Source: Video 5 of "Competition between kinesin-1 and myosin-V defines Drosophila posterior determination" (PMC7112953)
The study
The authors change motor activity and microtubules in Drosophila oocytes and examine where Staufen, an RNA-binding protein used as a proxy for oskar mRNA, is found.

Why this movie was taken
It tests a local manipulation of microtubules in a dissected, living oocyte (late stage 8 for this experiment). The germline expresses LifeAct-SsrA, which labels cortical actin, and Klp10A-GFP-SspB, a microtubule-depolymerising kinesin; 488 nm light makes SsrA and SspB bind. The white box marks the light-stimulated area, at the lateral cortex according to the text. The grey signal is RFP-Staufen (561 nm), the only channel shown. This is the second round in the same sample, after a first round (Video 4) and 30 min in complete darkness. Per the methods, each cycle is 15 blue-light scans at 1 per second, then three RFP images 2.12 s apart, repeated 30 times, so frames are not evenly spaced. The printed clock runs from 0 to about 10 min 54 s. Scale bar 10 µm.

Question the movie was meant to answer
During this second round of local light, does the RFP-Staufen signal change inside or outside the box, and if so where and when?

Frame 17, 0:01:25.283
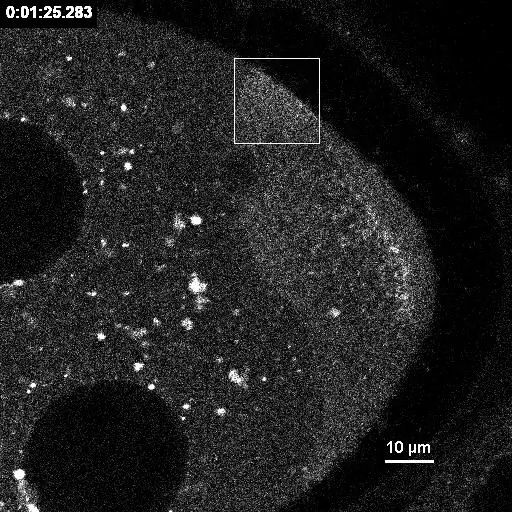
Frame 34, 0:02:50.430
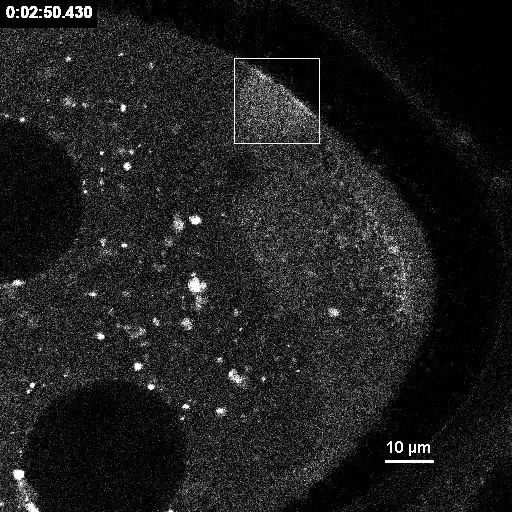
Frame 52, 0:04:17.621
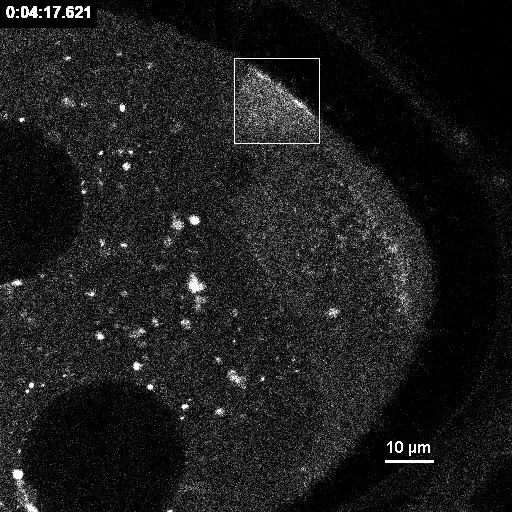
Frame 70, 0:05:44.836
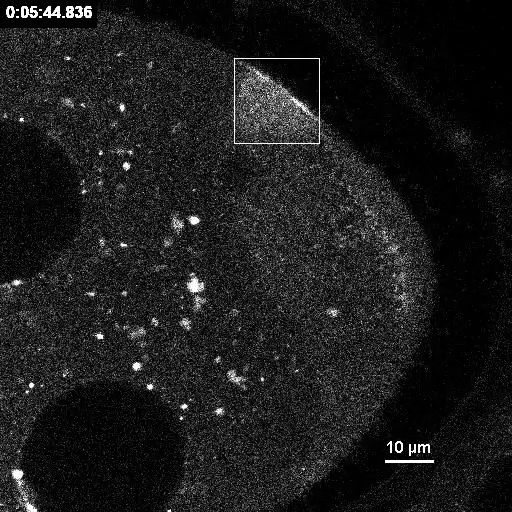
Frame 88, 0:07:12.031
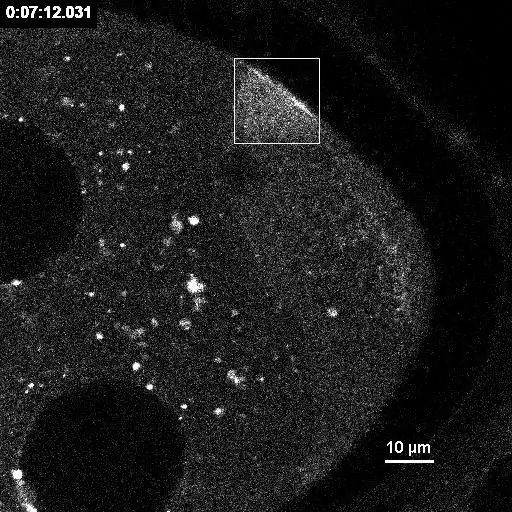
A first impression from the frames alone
The lit lateral membrane gains a rim within minutes, while the posterior membrane beside the richest Staufen pool gains none. The frames show a thin rim on the boxed membrane from about one minute. The posterior membrane, about 6 µm from the brightest granular Staufen, stays without a rim throughout. From other work, the posterior cortex has the fewest anchored microtubules and should retain Staufen best. If removing microtubules lets any cortex capture Staufen so quickly, the posterior cortex should already hold it. Inference: the posterior cortex of this oocyte may lack a working anchor or still be protected by microtubules, the band granules may be unable to reach it, or the lateral rim may depend on recruited Klp10A-GFP and not on Staufen capture.

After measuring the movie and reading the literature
Lit cortex gains rim; unlit posterior does not
In one fly oocyte the red Staufen-channel signal built up along the membrane only where blue light was shone, while the unlit rear membrane, like the unlit flanks, stayed bare; this is expected before the rear cap has formed, and no test here shows that the rear lacks an anchor.

In the oocyte, kinesin-1 is thought to pull Staufen off microtubule-rich cortex while myosin-V holds it where microtubules are sparse. The first reader saw a rim on the blue-lit lateral membrane and none on the posterior membrane beside the richest Staufen pool, and asked whether the posterior lacks a working anchor.

First, what could not be tested: no movie opened lights the pole or images its microtubules or anchor in the same oocyte. The cause is therefore open.

The observation holds. Measured along the whole lit cortex, the membrane goes from 0.96 to 1.75 times the cytoplasm beneath, starting at about one minute; the pole goes from 0.78 to 0.84. Late in the movie 5 of 5 lit segments have a rim and 0 of 4 pole segments do. This corrects an earlier figure of mine that sampled only one end of the box. A synthetic pole rim as bright as the local cytoplasm would be obvious; one of a quarter would be missed. The pole is also rimless in Video 4 (same oocyte) and Video 6 (a second oocyte), so 2 of 2 oocytes. The lit rim itself is strong in only 1 of 2; in Video 6 the lit cortex brightens mostly as a filled patch.

The contrast is not special to the posterior: 0 of 10 unlit flank segments have a rim either. The authors chose late stage 8 oocytes before a compact cap forms, and Figure 4B-C already displays the bare posterior. Video 2, another oocyte, keeps microtubule label along the posterior margin. Waiting for the cap is enough to explain what is seen. Against that, the paper's own model makes the posterior the stickiest cortex.

The reader's last alternative, a signal depending on recruited Klp10A-GFP, remains open. In Video 6 a box in mid-cytoplasm brightens about fivefold with box-shaped borders, and total red in the region rises 20% with little loss far away. GFP can turn red under blue light in fly tissue, and the no-Klp10A control carries no GFP fusion. But colcemid-treated oocytes barely brighten, the TagRFP channel falls in a lit box, the light dose is very low, and 488 nm alone gave no red EGFP in vitro. Cytoplasmic actin also recruits Klp10A, so real Staufen trapping away from the membrane is possible. Texture and burst-timing tests did not settle it.

Overall: a real, mostly ordinary contrast, visible in the source figure.

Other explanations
1. Missing or immature posterior anchor (15%). For: band inset, no rim in 11 min. Against: unlit flanks lack a rim too. Needs a light box on the pole; cannot be run.
2. Posterior cortex still guarded by microtubules (35%, overlaps the stage explanation). For: Video 2 margin label, 1 other oocyte. Against: Fig. 3 shows the posterior as poorest at stage 9. Needs microtubule imaging in the same oocyte; not available.
3. Lit signal partly from Klp10A-GFP, by photoconversion or leak (40%). For: mid-cytoplasm box, rising total, patch kept for two rounds (177k to 139k), smooth texture in Video 6 (0.087 against 0.41 in the band); the no-Klp10A control has no GFP fusion (genotypes); GFP turns red under blue light in fly neurons. Against: colcemid oocytes, described as the same recruitment, rise only to about 1.13 against 2.4; TagRFP channel falls in the Video 2 box, 56 to 45; light dose very low; 488 nm alone gave no red EGFP in vitro; the patch in Video 4 had mostly gone by the start of Video 5 after 30 min dark, as a reversible process predicts though diffusion also could; texture in the main movie did not become smoother (0.098 to 0.112). Needs a Klp10A-GFP oocyte without RFP-Staufen.
4. Blur hides a weak posterior rim (15%): a rim of a quarter of local cytoplasm would be missed.
5. Drift, saturation, repeated frames: rejected.

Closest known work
Nearest: PMC7112953, the source (passages opened). Same lit rim and the same rimless posterior in Fig. 4B-C, with the pre-cap stage stated. What is left as new is only the segment count and the pole's detection limit.
PMC13692671 (2026 preprint, passages opened): cortical exchange, unbinding slowest at the posterior (0.24 per min), cap established by stage 9; no light box in the passages read.
PMC5643094 (passages opened): arp1 mutant keeps Staufen in posterior cytoplasm with anchoring intact; similar inset pool, but a stage 9 mutant.
PMC4575167 (passages opened): GCaMP and mCD8-GFP in fly neurons turn red under mercury-lamp blue light. PMC4493561 (passages opened): EGFP converts under 405 nm; 488 nm alone did not. PMC7405548 and PMC6829896 seen in search only.

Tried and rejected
Mask-distance profile failed at the box. Contour profile of a check took only one end of the box because of my row limit; replaced by a check. Injection in a check used a different ratio; redone with the same measure in a check. Burst timing: raw signal rises only across light pulses (Video 6 round 3, -0.4 within, +8.0 across), but about 3% per-burst bleaching and recovery makes continuous capture fit too; inconclusive. In-plane mass budget does not exclude Staufen from other depths. Texture not decisive: smooth in Video 6, unchanged in the main movie.

